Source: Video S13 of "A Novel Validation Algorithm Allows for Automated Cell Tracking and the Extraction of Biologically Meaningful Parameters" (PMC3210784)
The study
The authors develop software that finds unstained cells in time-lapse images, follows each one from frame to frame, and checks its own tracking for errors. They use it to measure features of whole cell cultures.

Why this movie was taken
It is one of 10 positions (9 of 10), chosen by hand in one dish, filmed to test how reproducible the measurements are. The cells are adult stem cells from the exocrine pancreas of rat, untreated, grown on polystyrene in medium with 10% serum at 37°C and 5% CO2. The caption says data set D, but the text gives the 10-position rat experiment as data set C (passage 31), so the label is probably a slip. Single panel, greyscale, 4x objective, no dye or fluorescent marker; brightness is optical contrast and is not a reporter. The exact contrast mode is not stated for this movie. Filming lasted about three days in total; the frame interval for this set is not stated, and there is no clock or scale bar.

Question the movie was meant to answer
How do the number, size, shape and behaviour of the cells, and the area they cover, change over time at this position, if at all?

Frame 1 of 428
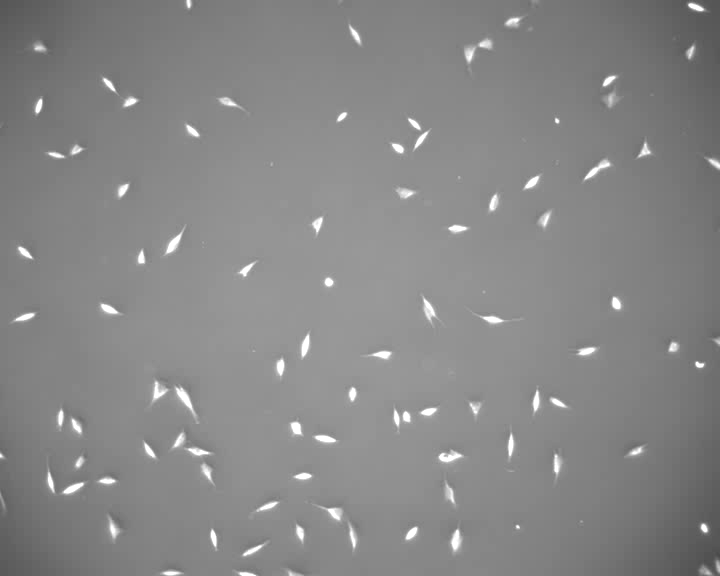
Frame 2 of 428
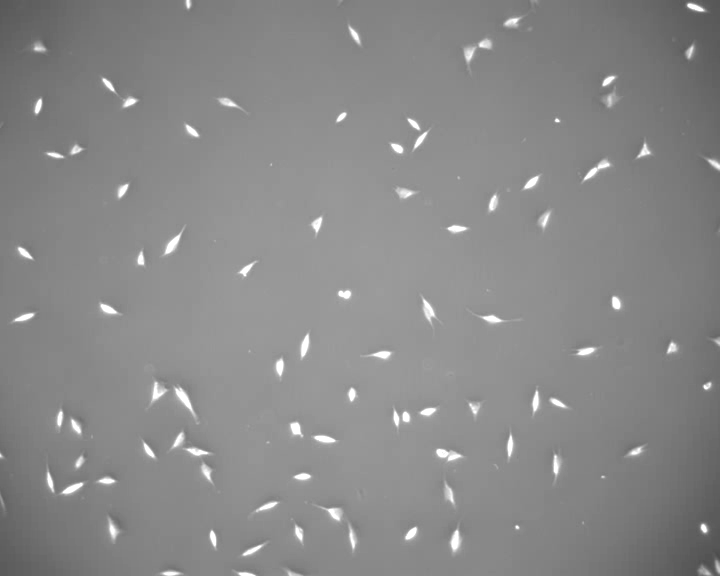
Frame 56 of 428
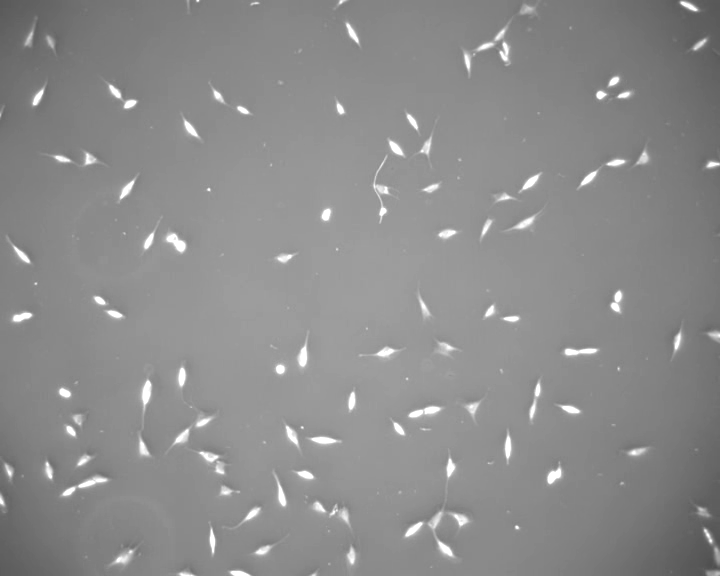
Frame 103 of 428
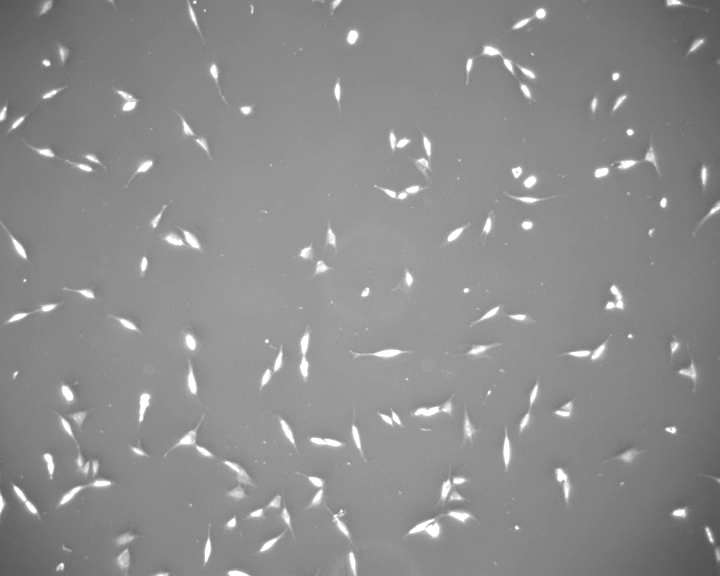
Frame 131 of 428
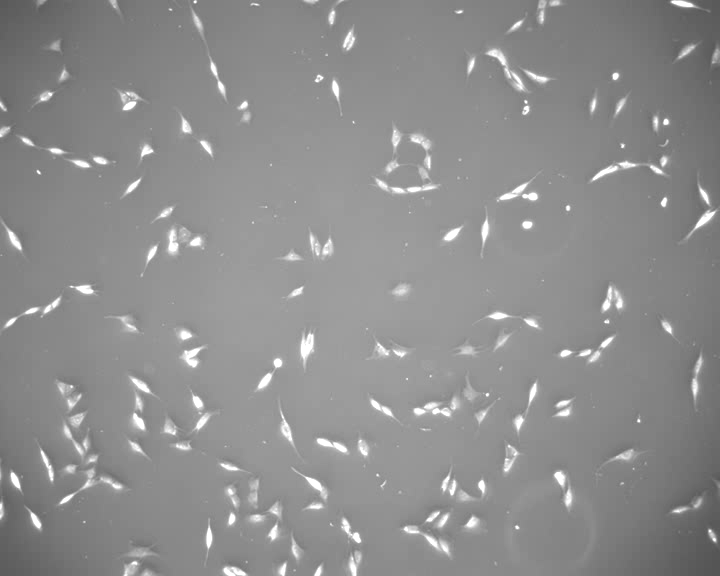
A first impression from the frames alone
A compact founder appears to seed a colony that stays on one spot for the whole film. A compact cell occupies this site at frame 1, a small cluster by about 131, a flat patch by 180, and a tightly packed, roughly triangular mosaic by 269. The mosaic remains recognisable late in the film. Free plastic surrounds it for much of that time, while other groups become chains. Site continuity suggests, but does not prove, one founder. Inference: low motility or strong cell-cell adhesion may be inherited, or matrix left by the founder may retain the daughters. The link between the founder's weak spreading and the colony's compactness is not made in the notes.

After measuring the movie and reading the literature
One still cell founds a stay-put colony
One compact rat pancreatic stem cell divided on the spot for about four rounds and its descendants stayed packed together, but this is a single case, its cause is untested, and 6 of 7 similar-looking cells in other films stretched into spindles instead.

What was not tested comes first: whether the behaviour is inherited, and whether adhesion or matrix holds the cells, cannot be read from an unlabelled film; and my population comparison used mask area, not checked division counts.

The colony itself is real: 1 of 1 followed traces to one cell. A bright compact cell rounds up at frame 21 and splits in place. Both daughters round up at 91-97 and make four; the four round up nearly together at 150-153; a fourth wave at 214-231 gives roughly sixteen. The gaps, about 70, 55 and 70 frames, fit the paper's roughly 12 h subconfluent life time if frames are 10 min apart, an inference. Bright bodies that come near are debris, gone within a few frames.

By frame 217 the centroid lies 3.5 pixels from its start while mask area has grown nearly fivefold and the outline stays near a disc; the stage is steady. Neighbours touch from about 220 and abut by 262-268, so clonality is shown to about 256, not for the whole film.

Is it unusual? Its mask is the tightest of 85 tracks at frame 100, and 3 of 97 are tighter at 140; but about 12 of 97 stayed put as well, and those tracks include undivided cells that had merely spread. The founder was among the slowest (3rd percentile) and roundest (4th) of 286.

Does founder state predict the outcome? Evidence is mixed. Solidity correlates with tightness (-0.46, -0.34); aspect ratio barely (0.21, p about 0.05), and not in the main movie at 140 (-0.11); neither predicts staying put. Early speed gives r=0.26 at 100 but a non-significant 0.17 at 140. All are uncorrected. Of twelve other compact, slow founders I viewed seven: six elongated, one stayed compact to 140 before lying in a mixed group. Only one of the six clearly formed a multi-cell chain. Five were not viewed, one of which could be a repeat.

My reading is one tail of ordinary clonal variation; matrix and contact cohesion stay open. The source text sets migration aside and uses these ten films for reproducibility of life times. I viewed Figures 9, 10 and 12 but not Figure 13, which shows this experiment, as no calls remained. The nearest paper opened, PMC6447157, already shows differing, infiltrated single-founder stromal colonies, leaving one new example in these cells.

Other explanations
(a) Founder shape predicts the colony (about 10% as a strong rule). For: solidity vs dispersion r=-0.46 (100) and -0.34 (140), p about 0.001-0.003; aspect ratio r=0.21 at both, p=0.054 and 0.044, sign as expected in 4 of 5 movies each time. Against: main movie alone r=-0.11 at 140; neither measure relates to staying put (aspect ratio vs displacement r=-0.12, p=0.28 and -0.03, p=0.79; solidity 0.02, p=0.89 and -0.14, p=0.20); founder area is a confounder (r=0.25 with dispersion at 100); 6 of 7 viewed compact founders elongated. Only one of those (position 5, founder 31) clearly made a multi-cell chain; several had hardly divided, so they show that roundness is transient more than that their clones scatter. The focal founder was also 21 frames from mitosis.
(b) Local surface or deposited matrix (about 20%): for, the centroid hardly moves; no readout.
(c) Contact cohesion by chance geometry (about 15%): for, the flat mosaic look grows after about 150; against, the clone is already tight at two to four cells. Not separable from adhesion.
(d) Several founders or immigrants before about 256 (under 5%): against, divisions in place and only passing debris. After 262 neighbours abut.
(e) Drift or splice (under 1%): a check.

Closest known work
Nearest opened: PMC6447157 (by keyword): bone-marrow stromal colonies in time-lapse with lineage trees, spread area and migration. Same: single-founder colonies followed by lineage differ from each other, and all its single-cell-derived colonies were infiltrated by outside cells within seven days, like the late abutting here. Differs: passages read treat proliferation and senescence, not founder shape or a stationary compact clone. What is left as new is only one example in rat exocrine pancreatic stem cells of a clone staying compact for about four divisions.
PMC6856116 (opened by keyword): synovial MSC colony growth curves, merged colonies excluded; no dispersion vs founder in passages read.
PMC3935944, PMC3628097 (abstracts only): holoclones, meroclones, paraclones; colony type ascribed to founder type. Tight vs scattered forms are established knowledge; different cells.
PMC4110749 (abstract opening only): colony-forming hESCs with distinct movement patterns.
PMC3742022 (abstract opening only): quantum dots in rat pancreatic stem cells; nothing on dispersion.

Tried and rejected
First batch tracking run returned nothing; rewritten. Several founders: rejected to about 256. Drift: rejected. Raw radius of gyration dropped because it follows founder area (r=0.54 at frame 100) and replaced by a disc-normalised ratio. The filter 'area grew 1.6-fold' was meant to select divided clones but also admits spreading single cells, so n=85 and n=97 are not clone counts. Frame 60 had six passing tracks: unusable. Censoring at contact favours isolated founders. Brightness gave nothing for dispersion (r=-0.12, p=0.31; -0.17, p=0.09) and a weak link to displacement at 140 (r=-0.25, p=0.016; uncorrected). My earlier wording that rounded founders in general scatter was too wide and is narrowed to 6 of 7 viewed that elongated. Not run, calls exhausted: hand-checked division counts, the five unviewed compact founders, Figure 13.

